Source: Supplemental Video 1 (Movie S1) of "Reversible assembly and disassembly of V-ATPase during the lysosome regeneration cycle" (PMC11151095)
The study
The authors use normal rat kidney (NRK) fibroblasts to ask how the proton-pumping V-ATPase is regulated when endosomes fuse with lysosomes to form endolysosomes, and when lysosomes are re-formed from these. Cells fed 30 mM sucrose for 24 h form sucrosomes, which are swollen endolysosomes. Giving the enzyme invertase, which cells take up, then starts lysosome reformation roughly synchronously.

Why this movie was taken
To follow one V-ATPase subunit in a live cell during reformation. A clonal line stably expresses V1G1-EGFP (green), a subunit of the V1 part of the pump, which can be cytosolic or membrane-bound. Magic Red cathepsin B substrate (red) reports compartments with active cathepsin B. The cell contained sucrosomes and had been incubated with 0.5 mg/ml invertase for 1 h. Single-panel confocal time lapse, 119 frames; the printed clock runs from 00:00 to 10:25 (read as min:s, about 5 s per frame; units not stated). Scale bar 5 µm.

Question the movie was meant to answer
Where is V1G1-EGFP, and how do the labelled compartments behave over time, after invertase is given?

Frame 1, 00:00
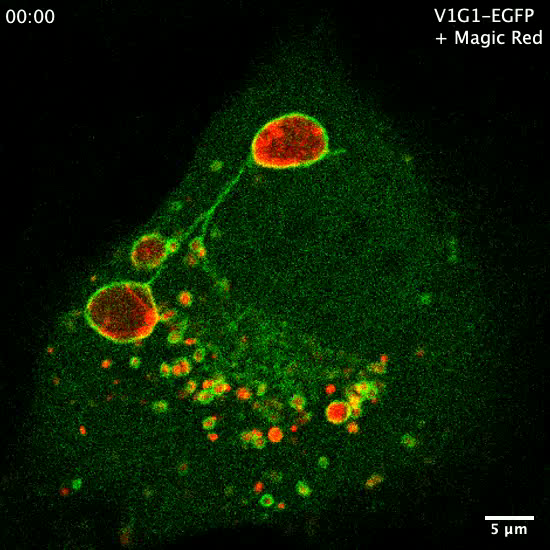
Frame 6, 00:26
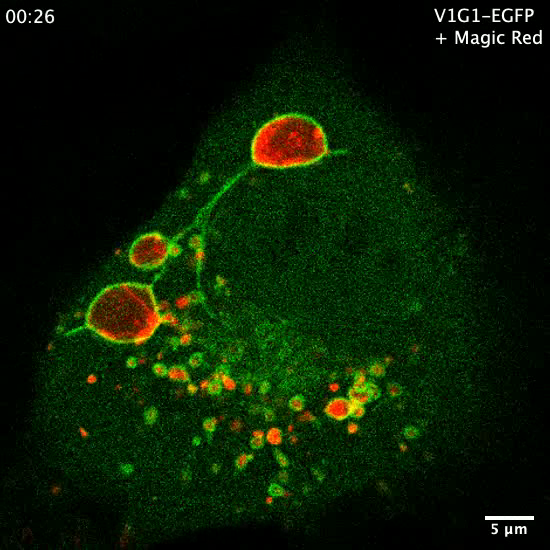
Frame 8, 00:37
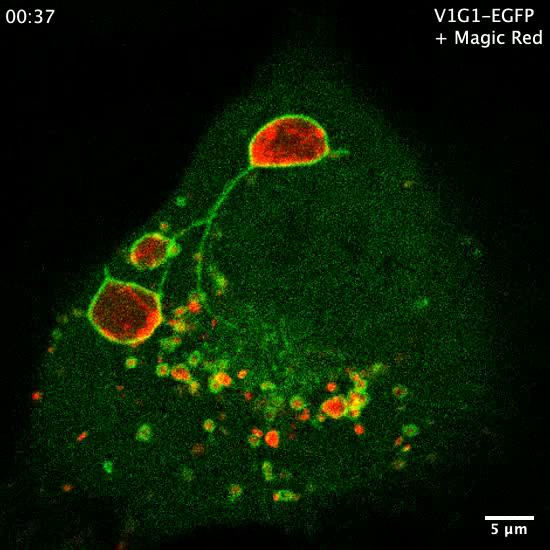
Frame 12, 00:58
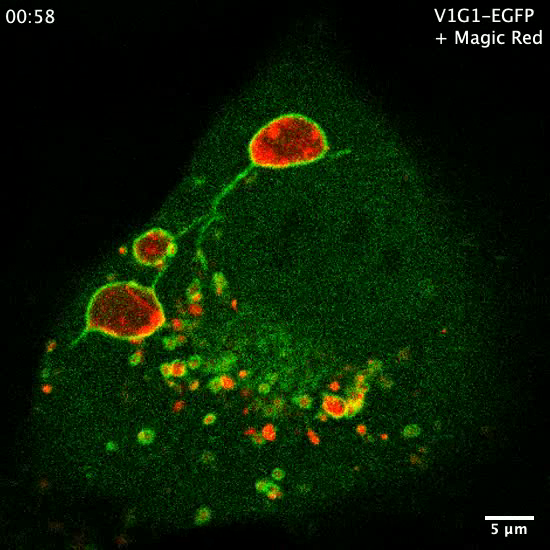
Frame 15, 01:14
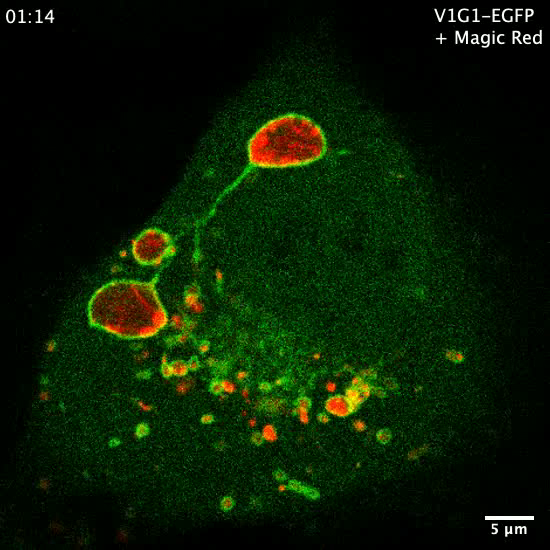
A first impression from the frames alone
Rim V1G1 falls by more than simple membrane transfer into tubules readily explains. Seen in the earlier measurements: rim V1G1 above cytosol falls by a quarter to a third on all three sucrosomes, while the cytosol and perinuclear cluster barely change. Moving membrane with its V1 into tubules should not lower V1 per unit of remaining rim unless tubules enrich V1. Assuming tubules about 0.1-0.2 µm wide, even 20 µm holds roughly 6-13 µm² of membrane, against something over 100 µm² for a sucrosome 5-8 µm across. Partial V1 release during reformation is therefore a serious candidate. Bleaching of a slowly exchanging rim pool beside a replenished cytosol could give the same pattern, as could rim tilt or focus.

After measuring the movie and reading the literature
Swollen lysosomes lose pump subunit within ten minutes
In one living cell, three of three measured swollen lysosomes lost about a fifth to a quarter of a proton-pump subunit from their surface in ten minutes while hardly shrinking; release of the subunit from the membrane is the best explanation, but it was not tested against the pump's membrane half or an untreated cell imaged the same way.

Sucrosomes are lysosome-like compartments swollen with sugar. After invertase they send out tubules from which lysosomes re-form. Does the parent membrane lose the V1 half of its pump, or only pass pump-bearing membrane into tubules?

What is missing comes first: no Vo channel, no untreated cell at the same laser dose, one cell only. The cause is therefore inferred.

The fall itself is seen in 3 of 3 sucrosomes. Rims traced on every frame lost 25%, 19% and 19% of V1G1 above local background, a little less than the first reader's quarter to third. Cross-sections shrank only 2-4%, width held and nothing saturated. Luminance falls too. Nucleus and cell mean lost 2-3%. Other bright membranes ranged from unchanged (left cluster) to 11% down (right cluster); perinuclear haze rose.

The right tubule is too small a store: by estimate it holds about a fifth of what the top sucrosome lost. Its density is about what equal partition predicts, given assumed dimensions. One result cuts against simple uniform release: over the second half of the movie the attached tubule kept its V1G1 while its parent rim fell 11%. Release may be weaker on tubules, or some V1 is sorted into them.

Bleaching is the main rival. The paper's FRAP half-recovers in about 45 s but reaches only about 0.65, so a slow pool exists. Bleaching that pool enough needs about 0.7-1% per scan, which should have more than halved the cytosol in this almost wholly imaged cell. In Movie S4, one unbleached sucrosome without stated invertase stays flat for nearly 12 min, a weak control because scans were fewer and dose is unknown. Red at the rim also falls, which I could not separate from colour compression.

Steady cytosol, which the first reader used as contrast, is uninformative: the lost V1 would raise that large pool by only 1-2% (inference).

The paper already reports net V1 loss with Vo retained, by 4-8 h after invertase. It uses this movie to show V1G1 in tubules and suggests loss follows scission, while calling the timing unclear. The figures I viewed contain no rim trace after invertase, and the searches found none.

I conclude that V1 release on these three parent rims is the best reading, at about 55%. Imaging V1 with Vo in two colours, in z-stacks at several laser doses, would decide it.

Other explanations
Imaging bleaching, about 20%. For: steady fall; FRAP recovery reaches only about 0.65 (Fig 5D; control curve in Fig S5I), so part of the rim pool is slow; the right cluster also falls 11%. Against: a 35-45% slow pool would need 0.7-1.0% bleaching per scan, which in this almost wholly imaged cell would remove over half the cytosolic signal, yet that fell about 2%; left cluster and brightest central spots barely fall, the tubule not at all. A cytosolic signal partly not EGFP, or replenishment, would weaken this.
Sorting of V1 (or whole pumps) into tubules, or membrane exchange that dilutes the rim, about 17%. For: tubule-to-rim ratio rises over frames 67-119; no Vo channel. Against: absolute tubule density is about what equal density predicts (tubule/rim about 0.5 for a tube near 0.13 µm, assumed dimensions); tubule total is about a fifth of the loss; area hardly changes, so about a quarter of the membrane would have to be exchanged. Tubules already cut off were not counted.
Focus, tilt or aberration, about 6%. For: red at the rim also falls. Against: width steady, area down only 2-4%, lumen red not falling, tubule and nearby clusters not falling together with rims.
Display rescaling or compression, about 2%: histogram not held constant, luminance falls too.
Transfer of membrane at equal density cannot by itself lower rim density.

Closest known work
Nearest: PMC11151095 (source, opened). Same: net V1 loss after invertase with Vo retained, in the same cells. Differs: population data over hours, loss suggested after scission. Left as new: a single-organelle, 10-min time course of the fall on 3 parent rims while a tubule is attached.
PMC5026700 (Bright 2016, passages opened): invertase-triggered tubules from sucrosomes; V-ATPase only discussed.
PMC12776041 (preprint, passages opened): live Vo and V1 vesicles in neurons, mRAVE-dependent assembly; no reformation in the passages read.
PMC13534531 (passages opened): mRAVE and mTORC1-regulated assembly; no sucrosome or reformation passage returned.
PMC5450189 (abstract only): Dictyostelium lysosomes neutralising to postlysosomes with WASH.
PMC12752500 (abstract only): Tetrahymena mucocyst V-ATPase disassembly.

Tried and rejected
Two contour runs ended without output and one used wrong seeds and traced cytoplasm; all redone.
Magic Red bleed-through: rejected, lumen red does not fall; rim red falls 7-18% and was not resolved.
Saturation, duplicate frames, histogram-matching correction: rejected.
Area driving rim intensity: detrended correlations 0.07, -0.15, 0.34.
A simple reading in which rim and tubule release V1 equally: not supported, tubule flat or rising.
Movie S2 has no V1G1 channel. Movie S3 follows formation, not reformation, and its green panel rises.
Pre-bleach values of the S4 neighbour (201, 118; two noisy frames) were not used.

